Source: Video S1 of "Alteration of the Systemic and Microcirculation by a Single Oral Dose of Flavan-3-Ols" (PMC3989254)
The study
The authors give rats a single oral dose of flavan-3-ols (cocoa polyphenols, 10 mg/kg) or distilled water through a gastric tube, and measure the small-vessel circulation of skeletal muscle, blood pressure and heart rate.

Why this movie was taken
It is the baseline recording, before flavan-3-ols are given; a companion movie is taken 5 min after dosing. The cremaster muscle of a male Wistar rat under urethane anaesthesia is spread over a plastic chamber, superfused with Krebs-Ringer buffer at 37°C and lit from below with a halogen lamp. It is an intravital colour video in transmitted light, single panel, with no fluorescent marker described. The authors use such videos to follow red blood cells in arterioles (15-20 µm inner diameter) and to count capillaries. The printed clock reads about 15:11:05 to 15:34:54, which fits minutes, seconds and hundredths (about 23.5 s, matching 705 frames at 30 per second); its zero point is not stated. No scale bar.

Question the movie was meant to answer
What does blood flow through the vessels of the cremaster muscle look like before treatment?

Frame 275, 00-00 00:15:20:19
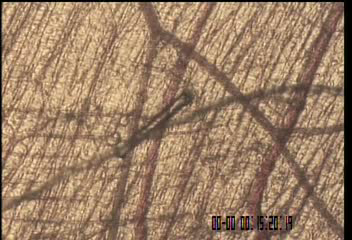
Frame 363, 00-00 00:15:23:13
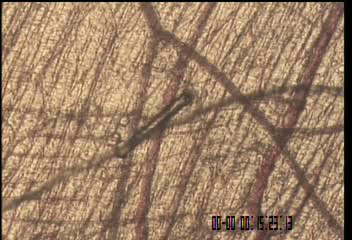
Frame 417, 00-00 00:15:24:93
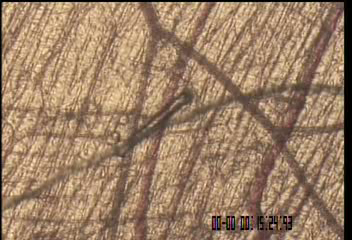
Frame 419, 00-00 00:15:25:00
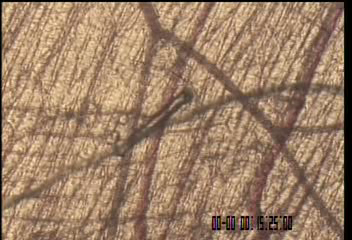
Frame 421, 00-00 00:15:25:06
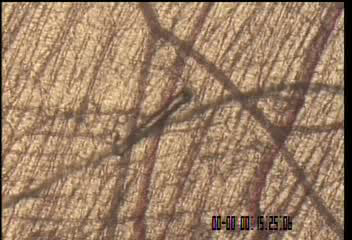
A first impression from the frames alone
One venous-type vessel loses about half its speed at constant calibre while the arterioles and the other venule hold theirs. Seen: the red-cell grain slows slightly by frame 363, to about 60% of its starting speed by frame 417 and to about half by frame 525, then stays there. Its width does not change, the arterioles keep their speed and the other venule slows only slightly. Inference: a local cause is more likely than a fall in arterial pressure, such as higher resistance downstream, less inflow from its own capillary group, red-cell clumping or leukocyte plugging. The slowing began before the second slide, so the slide did not start it. A baseline that drifts in one drainage path within seconds matters for a before/after comparison made 5 min apart.

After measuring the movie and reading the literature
One small vein steadily slows at rest
In a 23-second resting recording of one rat's muscle, red cells in one of the two measurable small veins lose about half their speed, gradually from the start, while the other vein and most measurable capillaries change little.

What cannot be tested comes first: arteriole speed, the feeders and outflow of the slowing vessel, and repetition. The result rests on one venule in one 23 s clip of one rat.

Blood leaves a muscle capillary bed through collecting venules. Two are readable here: V1 on the right, under the oblique arteriole, and V2 on the left. The first reader saw V1 lose half its speed from about frame 275 while everything else held.

I stabilised the movie and made space-time plots along each vessel. V1's streaks flatten visibly. Its speed falls from 0.38 to 0.21 px/frame above the crossing, 0.32 to 0.15 in the middle, and 0.31 to 0.14 below. Late/early ratios are 0.50-0.54 in 3 of 3 V1 segments against 0.80-1.01 in V2. The fall appears in both colour channels and without stabilisation. An off-vessel path gives nothing, and inserted texture of constant speed reads as constant. V1's width shows no trend and sharpness is steady. The slowing is real.

Three parts of the description change. A ramp from the first frames fits V1 better than an onset at 275 or a step at the late slide. The fall includes the stretch below the crossing. V2 is not wholly steady: its middle segment loses 20-34% depending on the estimate. And the arteriole claim is untestable, because their texture is fully scrambled between decoded frames.

The fall is local: of 8 readable capillary paths, 1 slows, 5 stay within 15% and 2 speed up. Paths that stopped would be missed. Because all V1 segments slow together, the change lies upstream in its inflow or downstream beyond the field, and the movie cannot say which. I favour waning inflow (about 60%, inference), although no arteriole in view changes calibre and the readable capillaries do not slow. Downstream resistance is next. Aggregation or leukocyte plugging has no direct evidence. A disturbance before the clip cannot be excluded.

Video S2 shows the same vessels but no readable venule flow.

The paper never measures venules; all four figures were viewed, and its velocity data come from one arteriole per animal with a vehicle group. In print, arteriole diameter oscillates at 0.05-0.10 Hz with capillary flow following in hamster muscle, and rat cremaster venules slow with imposed pressure. This is best viewed as a measured example of ordinary local flow variation. A longer full-rate recording including V1's feeders and outflow would decide.

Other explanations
1. Downstream venous resistance (out-of-field compression, stretch of the preparation, a plug): about 25%. For: whole visible length slows in proportion. Against: no widening seen, though 0.5-1 px would be near the noise; no plug in the field. The movie cannot separate this from the preferred reading.
2. Decay of a disturbance before or near the start (handling, small slide of about 3 px at frames 15-40): about 10%. For: decline runs from the start of the clip. Against: no earlier baseline; a step at the later, larger slide (frames 405-425) fits worse than a ramp, though a small extra step there (-0.04 and -0.03 px/frame in 2 of 3 segments) is allowed.
3. Field-wide fall in perfusion pressure as sole cause: about 2%. For: V2m and 1 of 8 capillary paths also fall. Against: V2u and V2l about 1.0 and 0.95, 7 of 8 paths do not fall. Census excludes any capillary that stopped.
4. Red-cell aggregation as primary cause: about 2%. For: V1 is very slow (rough scale of 2 um/px gives about 25 falling to 12 um/s). Against: no clumps resolved; a check's effect needed dextran.
5. Artefact (drift, focus, compression, estimator): about 1%; controls in checks.

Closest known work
Nearest: PMC6345695 (opened, a check, passages): hamster skin muscle; rhythmic arteriole diameter changes at 0.05-0.10 Hz, said to make capillary flow oscillate. Same: spontaneous flow change at rest on a tens-of-seconds scale. Differs: species, arterioles and capillaries, oscillation rather than a one-way fall. What is left as new: only a measured single-venule trace, halving in about 20 s beside a steadier venule.
PMC4605724 (opened, checks, passages): rat cremaster venules, speckle imaging; flow falls with imposed arterial pressure, more with dextran aggregation. Differs: no spontaneous drift; 80-frame averages.
PMC8087980 (opened, a check, passages): resting rat spinotrapezius; velocity varies between capillaries (CV about 49%). Differs: spatial, capillaries.
PMC2033822 (abstract only): intermittent flow and stasis in venules of rat tumours under NOS inhibition.
PMC3989254 is the source. The search covers openly licensed titles and abstracts only; older venule work may exist outside it.

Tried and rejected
Arteriole speed by space-time plot and decorrelation: no usable signal at every-second-frame decoding. Video S2 as repeat or control: no directional signal. Redness-profile width: unstable, failed on V2m and arterioles; green width used instead. Step at the late slide and flat-then-ramp from frame 275: both fit V1 worse than a ramp. Field-wide fall: rejected by the capillary census, which went against my earlier weight for it. Hand-picked capillaries: c1 steady, c2 falls 0.35 to 0.23, c3 0.26 to 0.36; c4-c6 too weak; c1b loses moving contrast after about frame 400, possibly a path shift at the slide, so not used.

